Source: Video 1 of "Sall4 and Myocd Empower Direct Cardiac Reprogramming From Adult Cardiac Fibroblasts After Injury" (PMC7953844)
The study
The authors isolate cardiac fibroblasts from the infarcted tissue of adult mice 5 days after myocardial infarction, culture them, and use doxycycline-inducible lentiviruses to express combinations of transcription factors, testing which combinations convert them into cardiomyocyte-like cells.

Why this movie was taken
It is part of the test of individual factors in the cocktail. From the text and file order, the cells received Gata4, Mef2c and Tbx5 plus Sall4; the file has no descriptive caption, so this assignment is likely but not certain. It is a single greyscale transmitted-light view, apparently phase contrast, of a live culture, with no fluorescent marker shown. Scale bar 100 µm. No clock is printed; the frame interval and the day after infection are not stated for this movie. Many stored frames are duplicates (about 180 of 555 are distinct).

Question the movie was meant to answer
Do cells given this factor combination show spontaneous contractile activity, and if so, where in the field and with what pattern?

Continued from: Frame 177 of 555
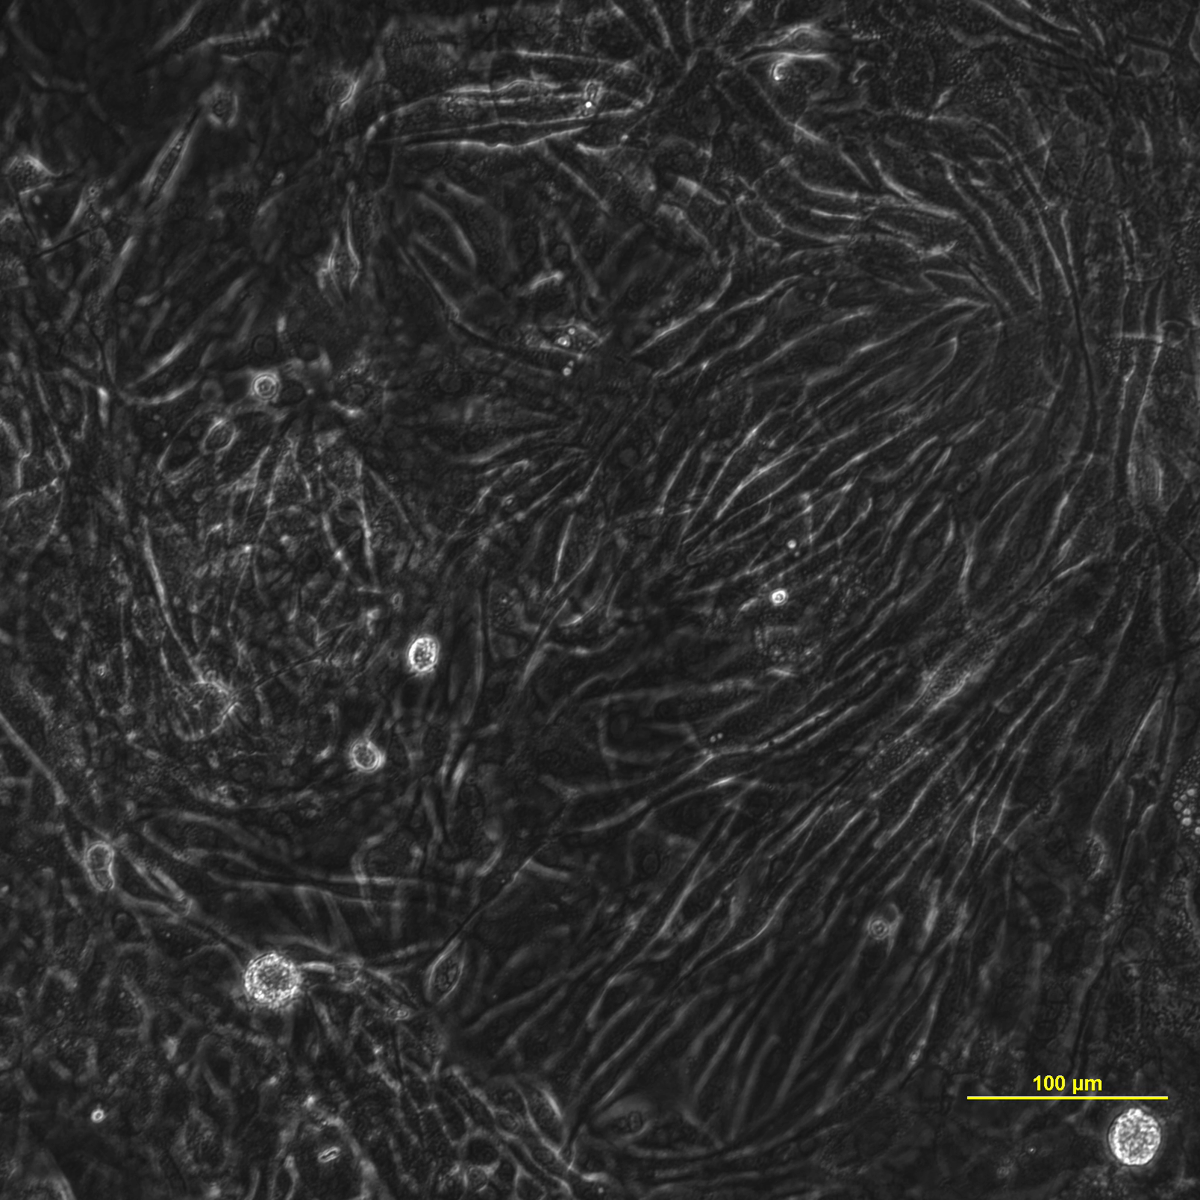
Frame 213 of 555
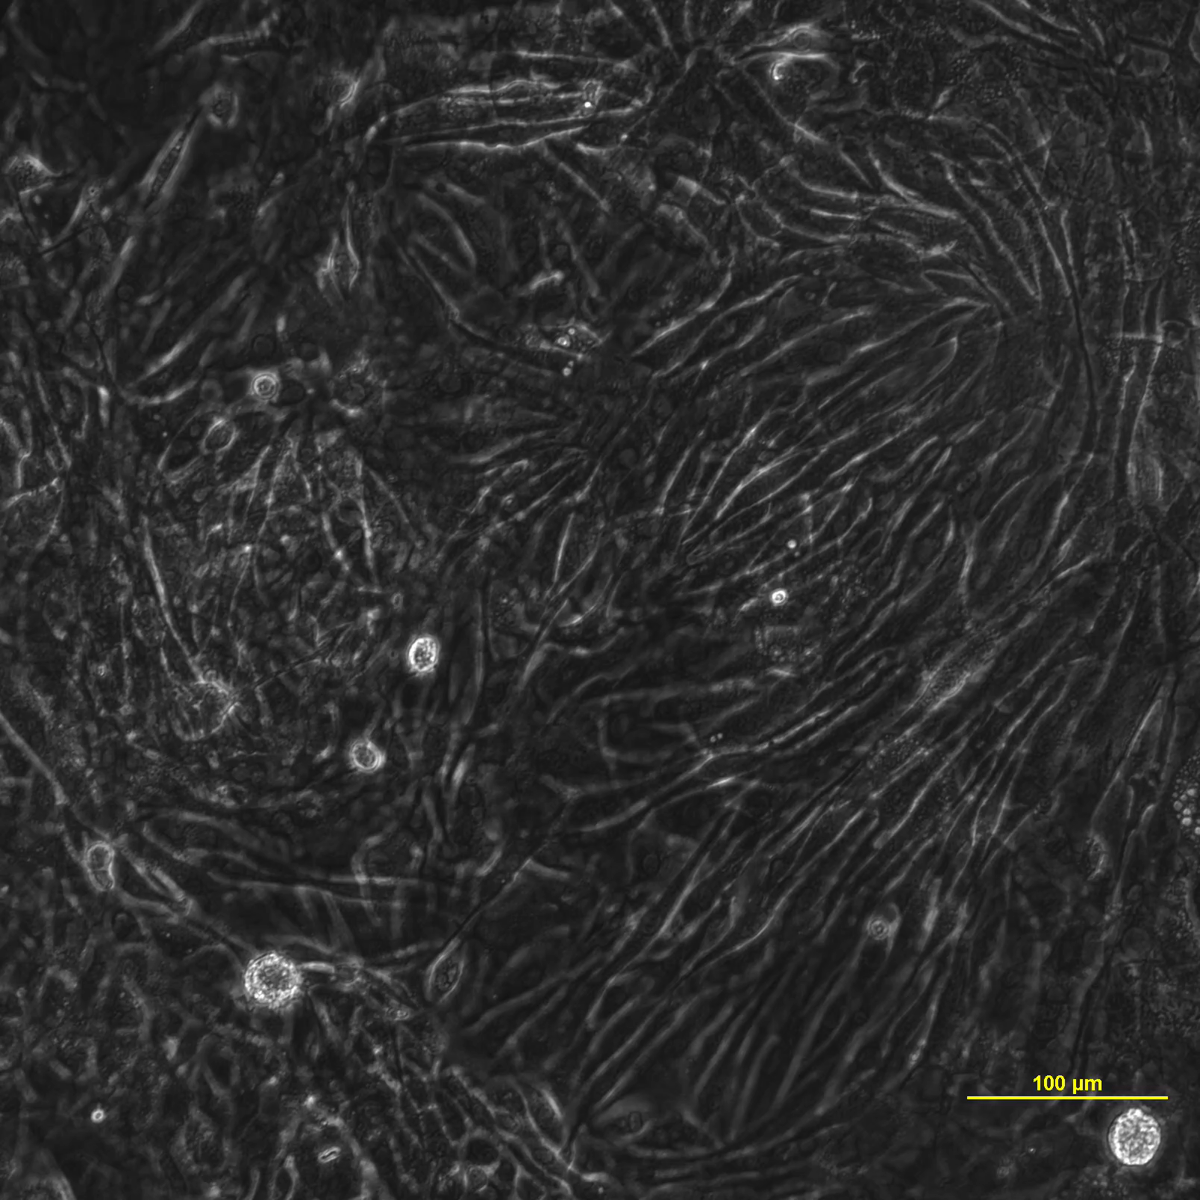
The two main contracting sites stay at rest, but the smaller groups around them become active toward the end. The local twitch of the middle spindles ends by about frame 186. From frame 196 cells along the top margin pull by about 0.7 µm, and from frame 205 they are joined by cells above and outside the disordered patch, which shift together by up to 1 µm. The rounded cells of the fan and the refractile body of the middle bundle have not moved.

The patch's cells are therefore at resting length, waiting, not relaxing or pulling. The neighbouring activity may be other converted cells firing on their own; it might also be early activity that will recruit better-coupled cells, but that is only a guess until a larger pull follows. Weak, local movements between large ones suggest that excitable cells are common in this sheet while most of their firing fails to spread.

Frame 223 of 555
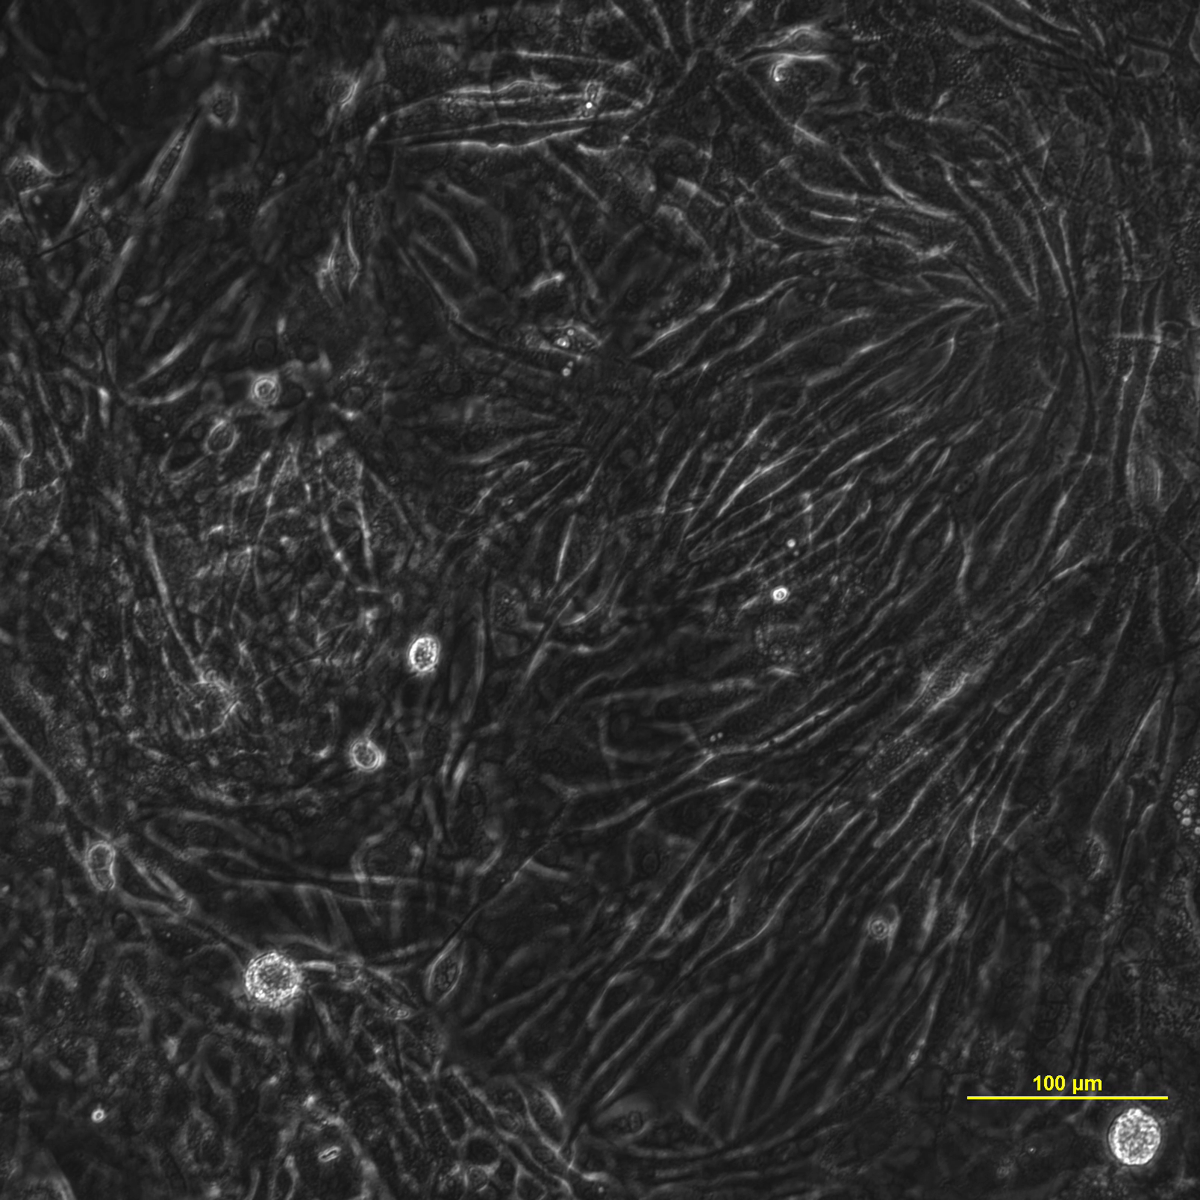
The sheet contracts again, this time with the disordered patch and the middle bundle together. At frame 214 the patch draws in, carrying the rounded cell at the fan's upper end about 1.7 µm inward; the top-margin spindles pull strongly, and the middle bundle reaches about half of its full displacement. By frame 223 the middle bundle and the far convergence are at or near full pull, the long outer bundle and the cells below the patch have joined, and the patch is still drawn in. About seven-tenths of the field is now displaced, with separate centres of convergence in the patch and the middle.

This is recurrence with the same directions as before, so these cells are beating. The middle bundle starts about 157 frames after its first beat, the patch about 120 after its own, so the two sites need not share one rhythm. Their near-coincidence could come from gap-junction coupling, from mechanical pulling by neighbours, or by chance between two pacemakers. The order, patch and top margin first and far convergence last, suggests excitation travelling across the sheet, at least this time.

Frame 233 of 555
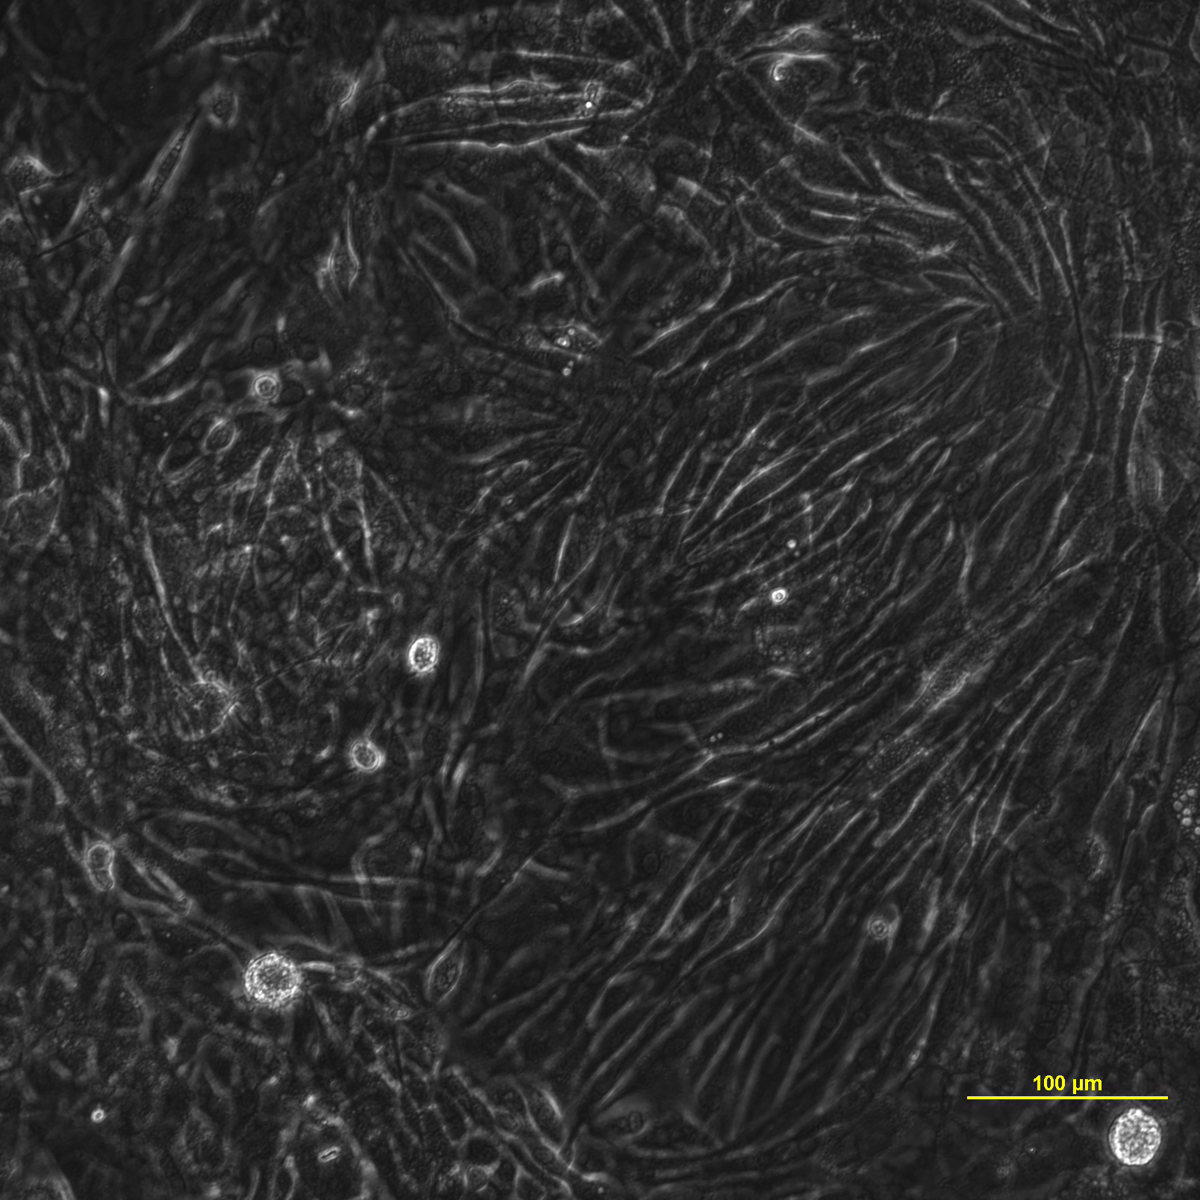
The cells hold the contracted posture and then relax together. The patch, the middle bundle and the far convergence stay drawn in through frame 232, but the stored picture is not renewed over that stretch, so the hold is not evidence of a sustained contraction. At frame 233 all of them let go: the patch keeps only about 12% of its displacement and the middle and far spindles about 20–25%. The fan's rounded cell is back to within about 0.3 µm of rest, and the bundle's refractile body to about 0.4 µm.

The release follows the same course as after the first beat of the middle bundle: most of the way in one step, with a small remainder. Calcium reuptake letting sarcomeres lengthen, with stretched attachments pulling passive neighbours back, would explain it. Patch and bundle relaxing in the same step supports a shared beat on this occasion. It does not show whether they are linked electrically or only pulled by each other.

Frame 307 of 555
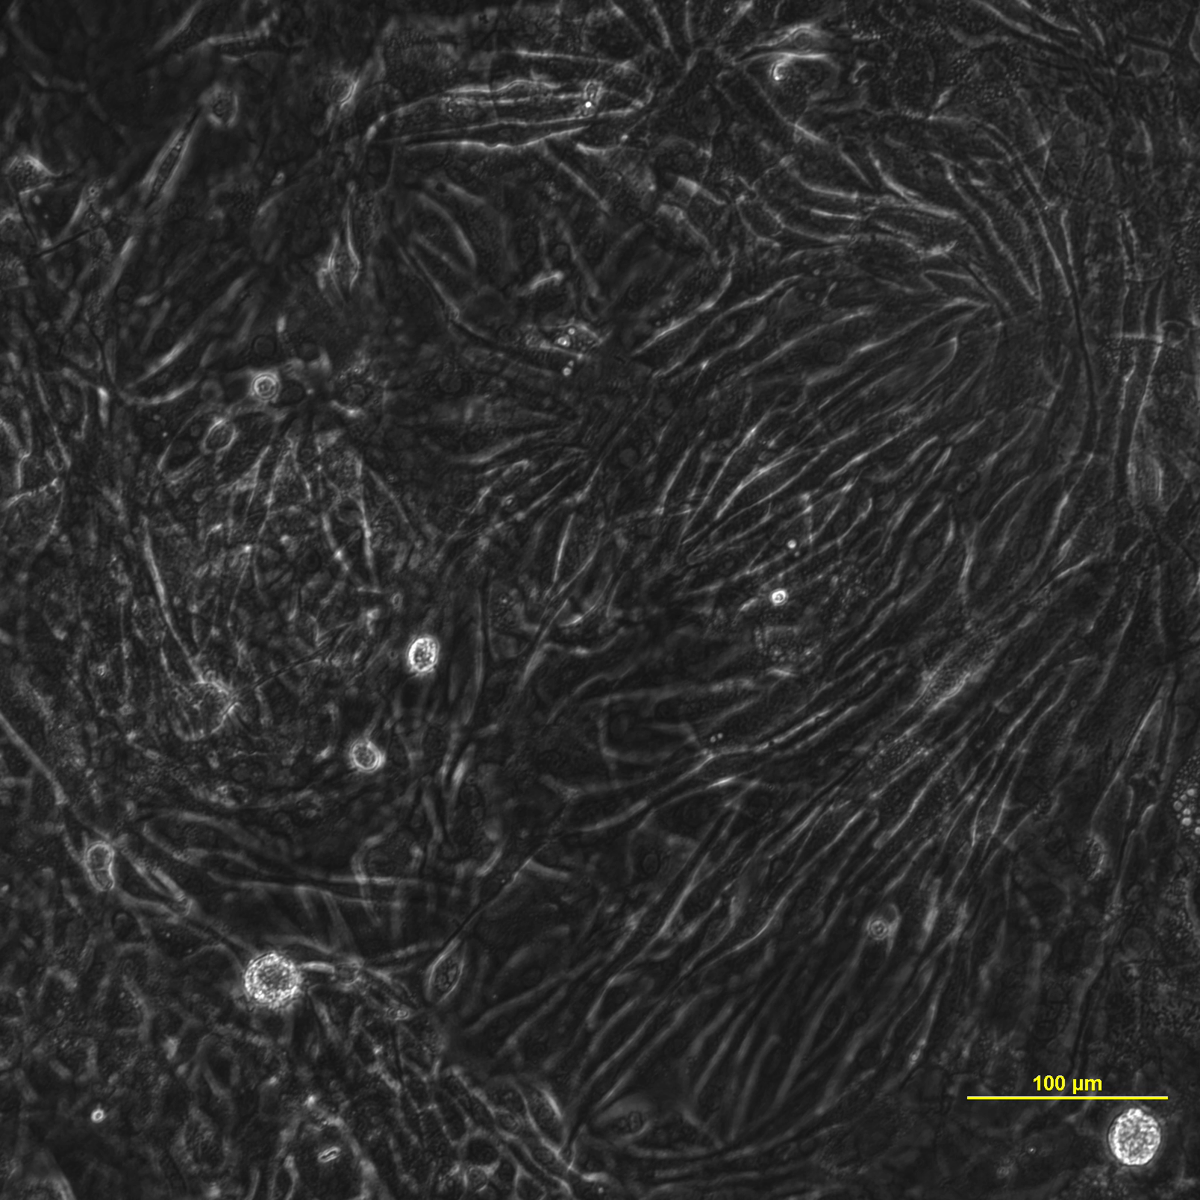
The sheet completes its relaxation and settles into another long pause. The remaining 10–25% of displacement in the patch and middle bundle fades by about frame 260, and the rounded cells, the fan and the refractile body then keep their resting positions through frame 307. A fast pull with a slower tail of relaxation is what cells with working calcium release but sluggish reuptake might show; recoil of soft, stretched neighbours would also slow the return.

Small, local activity continues. Around frames 242 to 250 the flat cells on the patch's outer side shift by about 0.8 µm, which explains the change in their edge, and around 288 to 306 a few spindles at the top margin shift by about 0.5–0.7 µm. Neither spreads. No large beat appears during the pause, as after the first one. This regular alternation of beat and long rest favours a slow spontaneous rhythm over random twitching, though two beats of the middle bundle are too few to settle it.

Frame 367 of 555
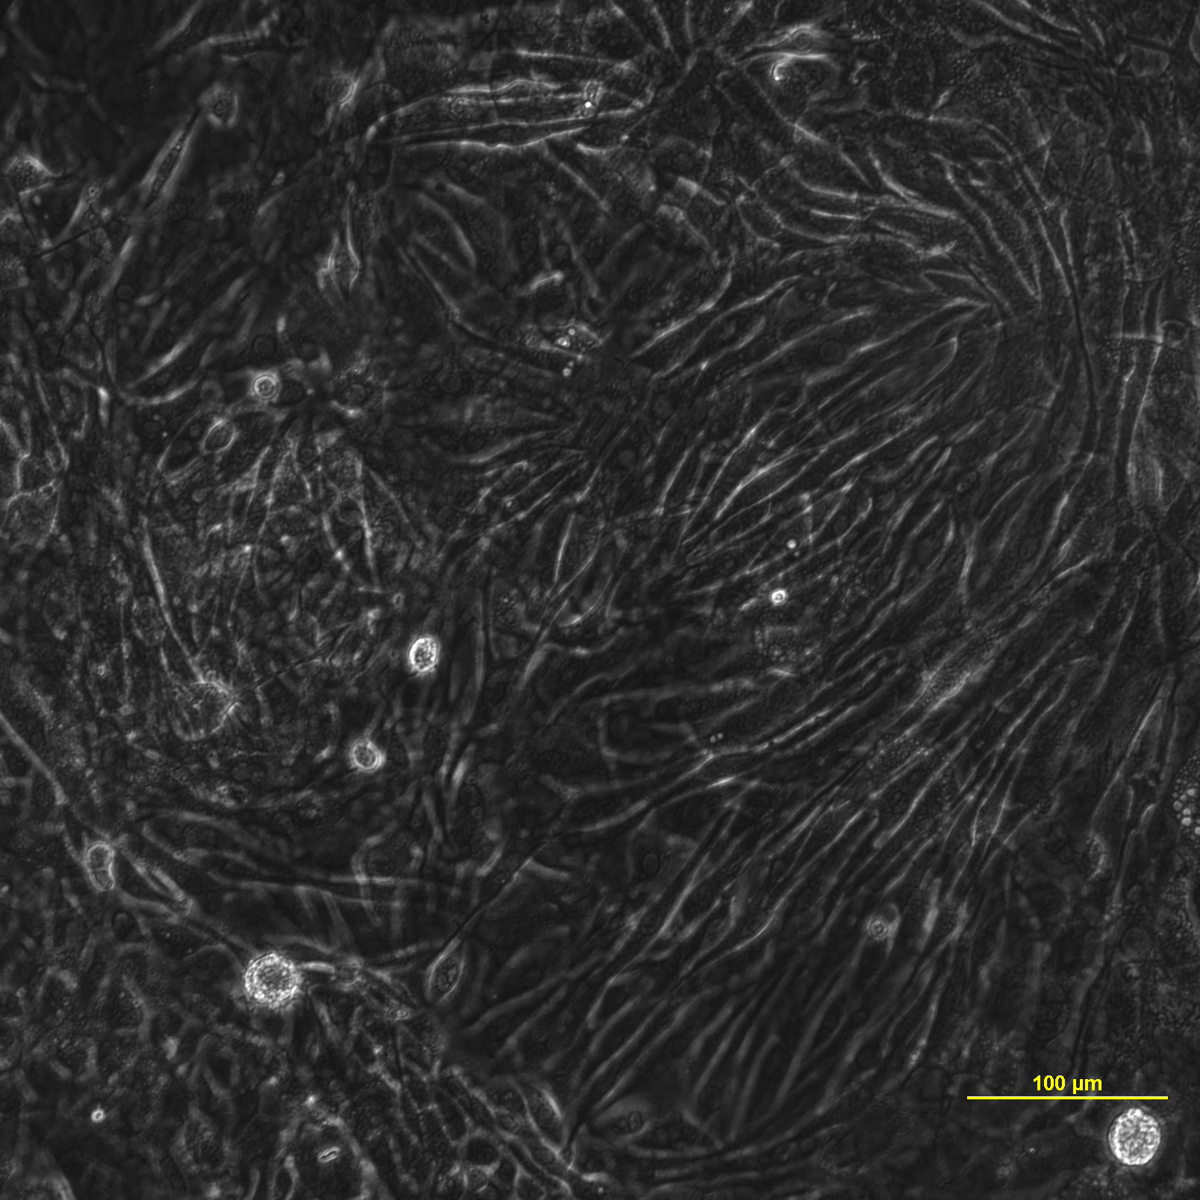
Small groups of cells become active one after another, ending with cells around the dark convergence point. The main sites are at rest until frame 361. Before that, cells along the top margin pull from about frame 316 and cells above the patch from 325, each by up to about 0.9 µm; the small group of middle spindles twitches for a third time at about 325 to 343, and the flat cells outside the patch shift from about 344. Each change is local and reverses.

From frame 362 a wider group pulls: spindles on both sides of the dark convergence point move up to about 0.9 µm toward it, the bright rounded cell at the patch's edge is drawn slightly along, and the flat cells outside the patch shift again. The refractile body in the middle bundle and the fan's rounded cells hold position. Movement toward a shared point fits shortening of cells at that convergence. It could be the first recruited part of a larger beat of the middle bundle, or one more local twitch; the posture at frame 367 is still held, so its outcome is not yet shown.

